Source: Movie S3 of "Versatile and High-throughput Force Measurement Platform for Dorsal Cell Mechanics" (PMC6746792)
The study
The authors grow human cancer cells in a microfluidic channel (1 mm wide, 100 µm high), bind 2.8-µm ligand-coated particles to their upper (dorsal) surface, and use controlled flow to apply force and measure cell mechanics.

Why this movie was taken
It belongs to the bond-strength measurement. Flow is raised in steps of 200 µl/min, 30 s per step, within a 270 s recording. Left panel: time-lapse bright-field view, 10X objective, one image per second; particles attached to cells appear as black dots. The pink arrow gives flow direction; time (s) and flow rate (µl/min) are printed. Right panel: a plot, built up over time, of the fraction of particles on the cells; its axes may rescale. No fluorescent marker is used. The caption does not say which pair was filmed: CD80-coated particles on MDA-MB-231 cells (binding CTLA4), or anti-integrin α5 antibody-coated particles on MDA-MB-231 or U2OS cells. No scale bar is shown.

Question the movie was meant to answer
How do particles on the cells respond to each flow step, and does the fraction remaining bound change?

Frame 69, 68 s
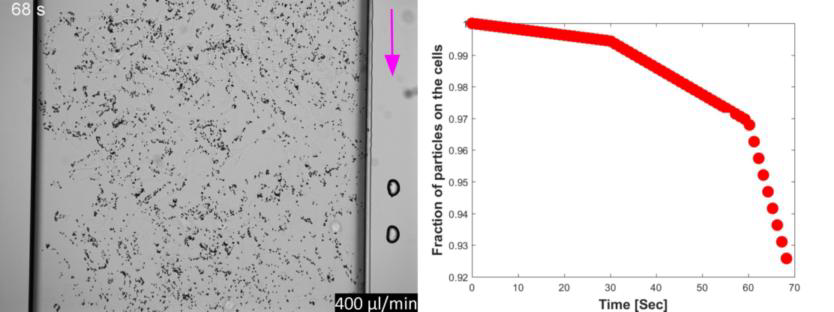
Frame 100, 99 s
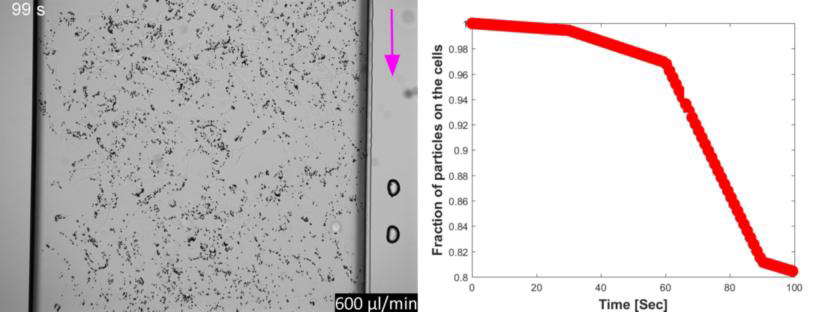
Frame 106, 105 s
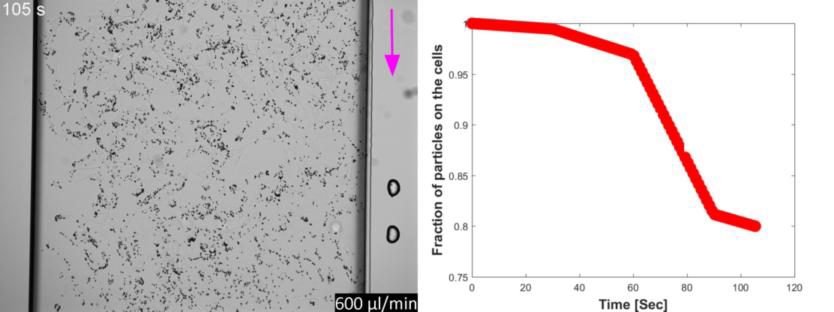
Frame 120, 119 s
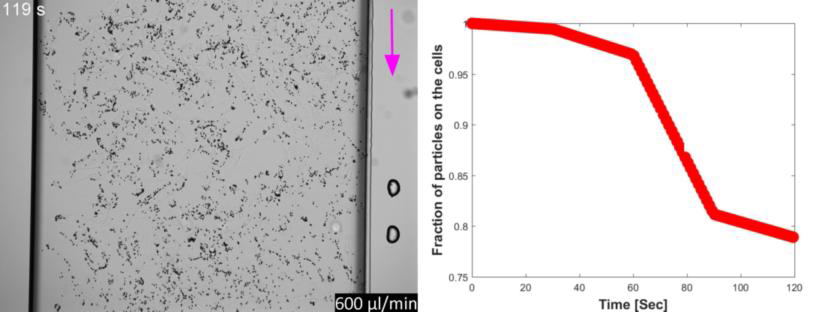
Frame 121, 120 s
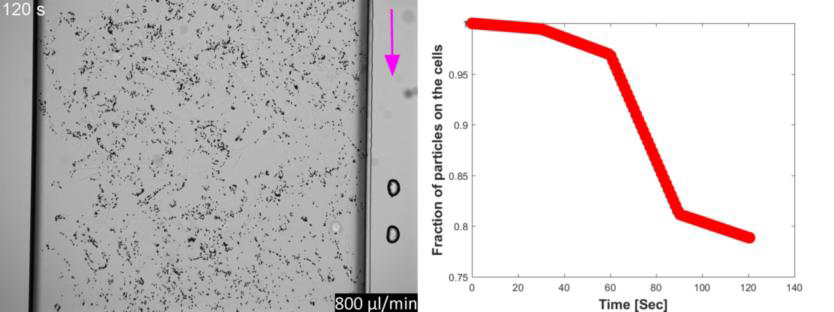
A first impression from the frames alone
A weakly held minority goes at 400 µl/min, and most of the rest survive 3.5 times that setting. Seen in the plot: the 400 µl/min step takes the fraction from about 0.97 to 0.81, about three-fifths of all loss. Each later step up to 1400 µl/min removes only about 1.5-3% of the beads present at its start. Established: a uniform set of slip bonds should be lost ever faster as force rises. Inference: the cells may carry two classes of attachment (few bonds or bead-on-bead contact versus many bonds or cortical anchorage), or survivors may strengthen under load through catch bonds or adaptor recruitment. A third option is an early flow overshoot, with real flow rising less than printed later.

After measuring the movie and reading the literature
Bead loss came in bursts from uneven flow
Most of the bead loss at the 400 µl/min setting came in two bursts of a few seconds, just when the beads that stayed on were jerked downstream, so the flow was probably uneven and the apparent split into weakly and strongly held beads cannot be taken as a property of the bonds.

Cells in this movie carry ligand-coated beads on their upper surface, and flow is stepped up to pull them off. The first reader saw that the 400 µl/min step causes most of the loss while stronger steps do little. The images agree: 271 of 901 tracked beads are lost in that step (30%), against 4-10% in each later one, and bead darkness gives the same pattern. The absolute retained fraction depends on method, and tracking has about 5% false loss at zero flow.

The paper already plots and interprets this. Fig. 4c shows the curve in two cell lines, and the text infers a sub-population needing a much higher rupture force. Its statement that loss stops is too strong, as its own figure and the images keep falling.

What the printed plot hides is timing. Its points lie on lines between 30-s corners. In the images, 227 of the 271 losses fall in two bursts, at 60-63 s and 67-71 s, with near silence between. At those moments the beads that never leave are kicked downstream, 333 of 424 and 341 of 421 in one frame, and then drift partly back. Glass marks outside the channel stay still, so this is motion inside the channel.

The best reading, at about 60%, is uneven flow delivery: an early surge strips beads below some strength and leaves few for later steps. Flow was not measured, so this cause is inferred, and the sticking-plunger mechanism is untested. Pump pulses and compliance lags are documented elsewhere.

Several measurements limit it. After 90 s the link weakens: 2 of 5 kicks in the 600 step and 1 of 24 later ones show clear loss, though a frame-by-frame correlation remains (0.42 with tracks lost). The kick at 94 s is the largest in one frame yet removes few beads, so kick size alone does not set loss. The drop recurs in the paper's averages for both integrin groups, so the surge would have to be systematic. CTLA4 beads already fall at 200. Survivors also move further downstream with each step, so mean force probably rose and many beads truly held.

Clumping is not the main cause: beads with no close neighbour lost 40 of 143, like the rest. Strengthening under load is neither shown nor excluded.

Conclusion: the observation is confirmed and already published; two bond classes are not established; uneven flow, the first reader's third option, is the best supported in this one recording. A flow sensor in line, and 1400 µl/min applied directly to fresh cells, would settle it.

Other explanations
1. Two discrete attachment classes (the paper's reading), about 20% as main cause. For: one dominant step, persistent survivors, the same shape in two cell lines. Against: loss never stops and rises again (track loss 4.1% at 1000, 6.6% and 6.9% at 1200 and 1400); a broad distribution cut by a surge would look the same. The movie cannot separate one broad distribution from two classes.
2. Bead-on-bead contact, about 10% as main cause. For: crowded beads (4 or more neighbours) lost 15/37 (41%) in the 400 step. Against: beads with no neighbour within 7 px lost 40/143 (28%), like all beads (271/901, 30%), and in the same bursts (10 and 27 of the 40).
3. Survivors strengthen under load, about 10%. For: the 94 s kick is as large as earlier ones and removes few beads. Equally explained by weak beads being gone already.
4. Stage jolt or focus change, about 2%. Against: still glass marks and stable background. Contrast of survivors with at most one neighbour (n=225) fell about 12% over the burst, so darkness overstates loss; tracking shows the bursts too.
5. Mean flow failing to rise after 400, about 5%. Against: continued downstream shift and recoil at switch-off.

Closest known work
PMC6746792 (source, opened): the same split and sub-population reading, plotted at 30-s points with ideal flow. Left over here: loss inside the 400 step is two bursts that coincide with survivor kicks, a caution about the assay, not new biology.

PMC7911545 (nearest other paper opened, in passages): stepped hydrodynamic pull on HeLa cells on RGD, sorted into weakly and strongly attached bins. Same logic; whole cells and a micropipette instead of beads in a channel.

PMC7231304 (opened in passages): syringe pumps can give pressure pulses, mainly at low flow. Same class of artefact, no cells; these rates are higher.

PMC10673418 (opened in passages): compliance delays steady flow after a pump setting, seconds to hours; different device and far lower rates.

PMC11894259 and PMC5081513 (abstracts only): integrin bond lifetime rising with force, and bonds strengthened by cyclic force; relevant to rival 3.

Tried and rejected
Streak length as a flow meter: too few and threshold-limited streaks outside 60-69 s. Fixed volume per kick: not firm. Kicks becoming steadily more frequent: not so, mean intervals 13, 6, 3.5, 5.6, 4.6, 3.8 s. Kick-loss link for every kick: fails after 90 s at the event level. Motion faked by departing beads: rejected with survivors only. Clumps as main cause: rejected. Stage jolt: rejected. Two scripts failed and were rerun (a check returned nothing, a check syntax error). The Sheetz paper cited by the source was not found.

